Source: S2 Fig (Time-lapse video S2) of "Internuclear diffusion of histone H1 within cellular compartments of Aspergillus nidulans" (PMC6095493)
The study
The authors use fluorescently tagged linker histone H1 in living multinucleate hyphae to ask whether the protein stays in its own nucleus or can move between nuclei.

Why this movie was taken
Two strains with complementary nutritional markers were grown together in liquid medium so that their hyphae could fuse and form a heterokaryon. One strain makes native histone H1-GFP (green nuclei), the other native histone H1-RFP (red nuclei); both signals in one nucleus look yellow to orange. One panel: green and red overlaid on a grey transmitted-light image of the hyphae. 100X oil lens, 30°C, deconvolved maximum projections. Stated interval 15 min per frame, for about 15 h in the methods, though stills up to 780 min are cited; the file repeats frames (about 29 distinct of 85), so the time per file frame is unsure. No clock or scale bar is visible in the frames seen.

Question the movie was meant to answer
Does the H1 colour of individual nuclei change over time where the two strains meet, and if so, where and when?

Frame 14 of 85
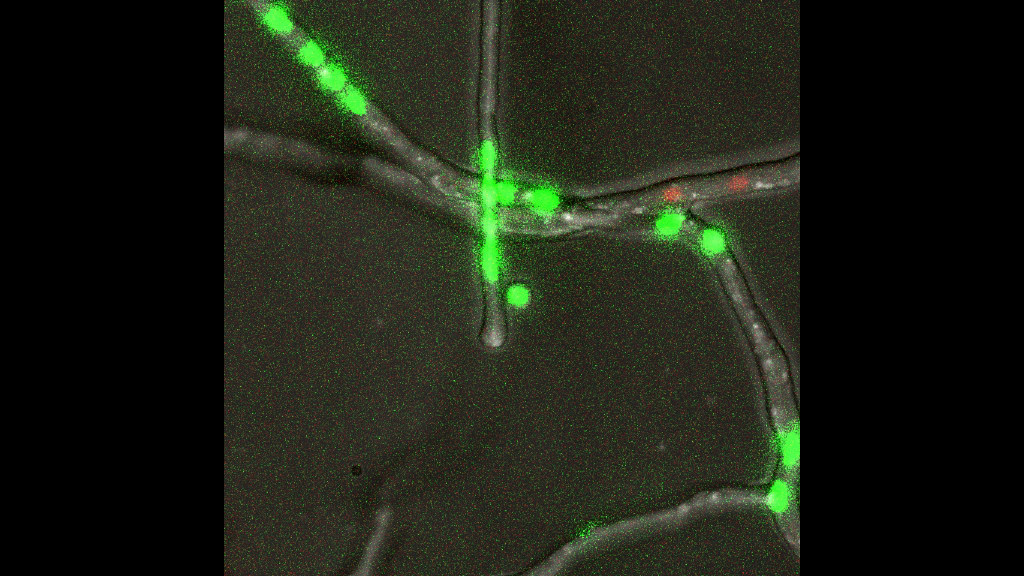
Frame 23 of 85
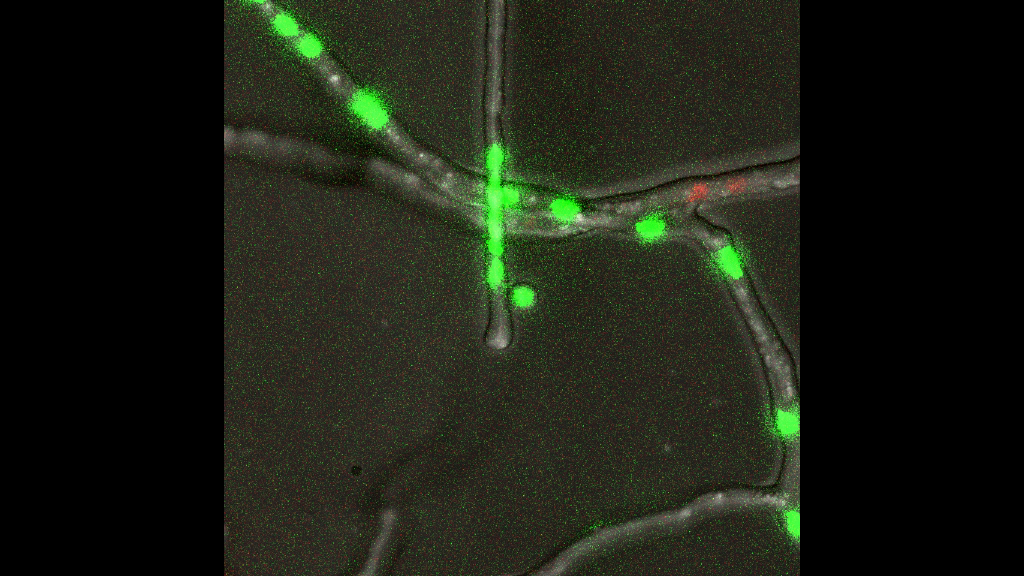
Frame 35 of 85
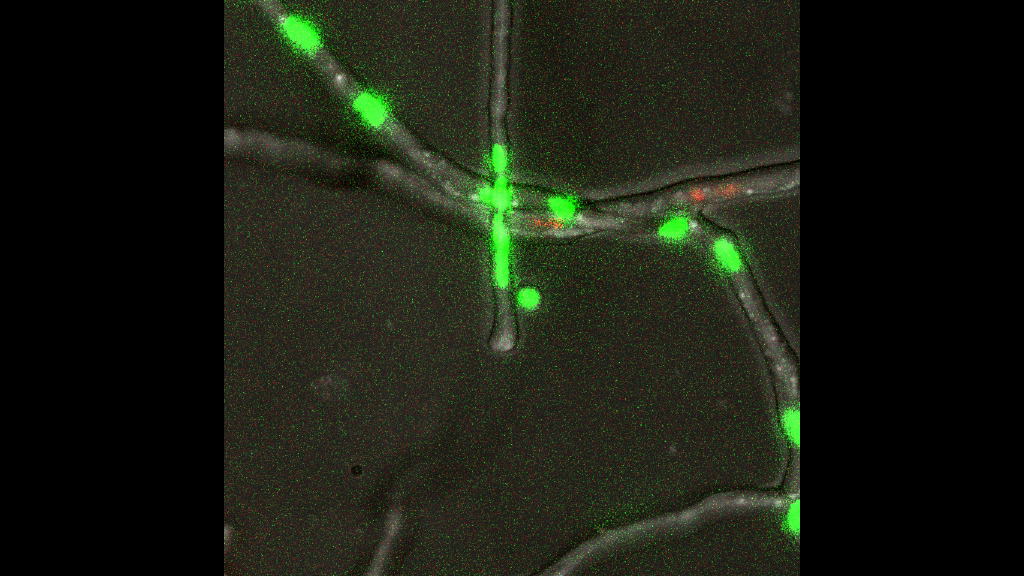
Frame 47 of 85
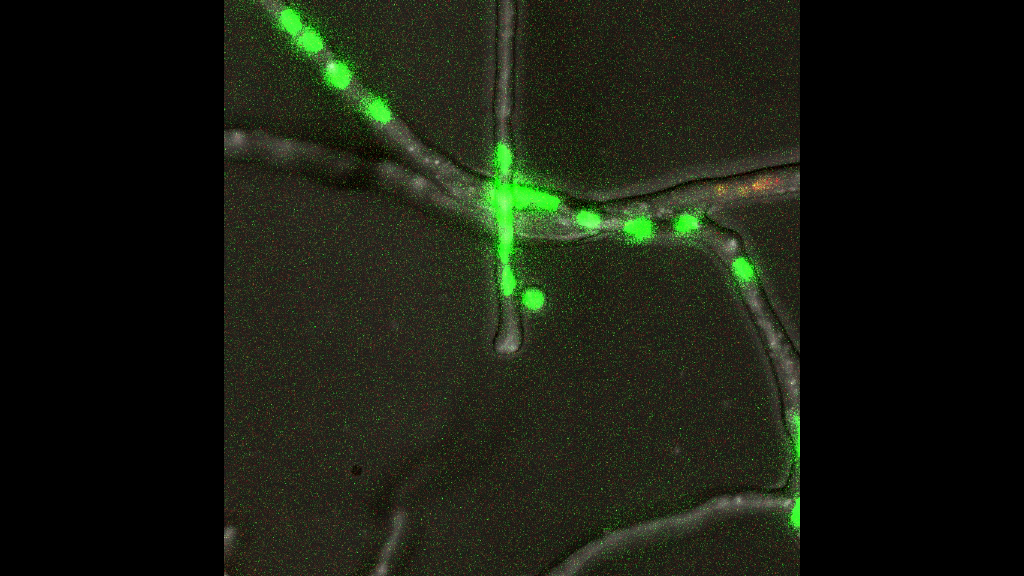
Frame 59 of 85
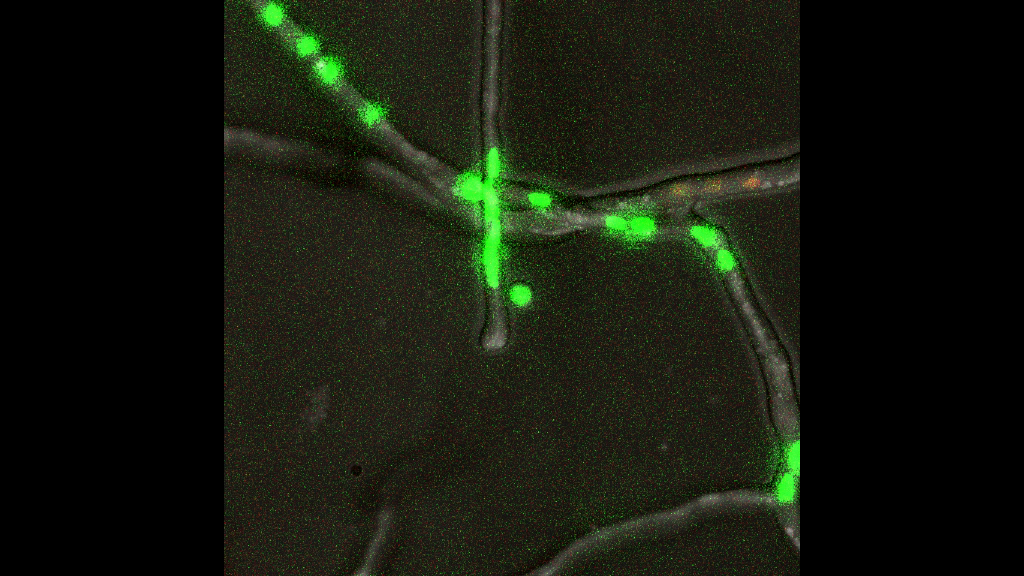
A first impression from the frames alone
Nuclei of both H1 colours flare and elongate together, only in one set of tubes. Seen: at frame 38 GFP bodies in the shared stretch and upper side hypha swell and elongate while the branch signals streak and brighten in both channels. The crossing hypha, the spore and the GFP-only file do not, and the partly cropped nuclei at the next branch point show no obvious flare. A change in exposure would affect all of them. Inference: the affected tubes responded as one compartment, through a synchronous mitosis across the two strains' nuclei or a pulse of rapid nuclear streaming blurred in the projected stack. Compaction in mitosis would not by itself explain the roughly fivefold RFP rise recorded in the notes, so arrivals or motion blur deserve equal weight.

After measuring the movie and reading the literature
Nuclei of both strains flare together near fusion
Where two fungal strains have apparently fused, nuclei of both strains flare and lengthen in one image and the green ones then look smaller and more numerous, as after division, while neighbouring tubes do not flare; whether the red ones also divided is likely but less secure, and all of this is one event in one movie.

The tests that would settle this cannot be run on the file: there is no spindle, pore or septum marker, the stacks are already projected, and the key moment is a single image. It is also one event in one of three movies. What follows separates what is seen from what is inferred.

Seen. Hyphae of a green-H1 and a red-H1 strain meet. The scene is stable until, in one image (file frames 38-40; 240 min in Fig 2C), nuclei in the branch, shared stretch, side hypha and right arm flare. Branch red rises about fivefold and round bodies become streaks; green area more than triples in the stretch and side hypha. The next image is mostly back to normal. The spore, crossing hypha and upper-left green file do not follow, and cropped nuclei at the next branch point do not flare. A global exposure change is excluded.

The aftermath distinguishes explanations. In a fixed window there are exactly two green bodies in 12 of 12 images before and three or four in 7 of 7 after, with median area down about 35%; the upper-left control falls 12% and the spore 1%. This supports division of the green nuclei, which the paper also states. One green body, however, stays near its old size through frame 50. For the red nuclei the case is weaker. The count is two in 12 of 12 images before, but three in only 3 of 7 after; bodies merge and leave the frame. Separated bodies do carry about half the former red, and total red returns near baseline, so lasting arrivals are unlikely. The green-to-red ratio steps from 0.10-0.22 to 0.4-0.9 and stays up.

Inferred. I favour one parasynchronous mitosis in the fused tubes, about 85% for the green nuclei and 70% for both strains. Mitosis alone does not explain the size of the red rise, more than half of which lies near the image edge; motion within the projected stack or a brief entry probably contributes. The cause of the colour mixing is untested.

The paper reports that colocalisation coincided with a mitotic event in an adjacent compartment and pictures the flare. It does not say that the red-strain nuclei responded in the same image or that neighbours stayed quiet. S4 Fig concerns another experiment. Parasynchronous mitosis in a common cytoplasm is long known in A. nidulans, and septal pore closure at mitosis could explain quiet neighbours. What remains is a small extension of a known kind, seen once and not repeated in the two other movies. Raw slices at 240 min and a repeat with a spindle marker would decide it.

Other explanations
(a) Green nuclei divided; red nuclei only streamed, brightened or were joined by one from outside the frame: about 15-20%. For: red count 3 in only 3/7 images, streak touching the edge. Against: per-body red about half, total red back to baseline.
(b) Streaming pulse without any division: about 8%. For: long streaks. Against: peak red rises; red and green profiles agree within 2 px with no common direction, though this misses motion if channels alternate per slice; green count and area change in 7/7 images while the control file does not.
(c) Exposure, deconvolution or focus artefact: about 3-5%. Against: spore, crossing hypha, upper-left file. A local depth effect is untested without raw slices.

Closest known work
PMC6095493 (opened; source, nearest): same event, called mitosis in the adjacent compartment. Left as new: same-image response of the red-strain nuclei, its confinement, and the counts.
PMC7600787 (passages opened): parasynchronous mitosis in A. nidulans, citing Rosenberger & Kessel 1967 and Clutterbuck 1970 (those not opened). Same kind; passages read do not describe two marked strains.
PMC3967960 (passages opened): parasynchronous waves within a common cytoplasm; basal compartments arrested. Fits the confinement; no heterokaryon.
PMC8999480 (passages opened): septal pores close as NIMA leaves at mitosis. Could explain quiet neighbours; no fusion experiment.
Title/abstract searches for synchrony in heterokaryons found no direct match; a limited search.

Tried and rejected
Global exposure change. First upper-left measurement gave zeros through a crop error; redone. First 2-D channel lag hit its search limit and was contaminated by green neighbours; replaced by a branch profile. First alignment script failed. Mann-Whitney p in a check withdrawn. The earlier '3 to 5 green bodies' window includes nuclei hidden at the crossing hypha; replaced by the fixed window x>590. S3 jump is a display change.

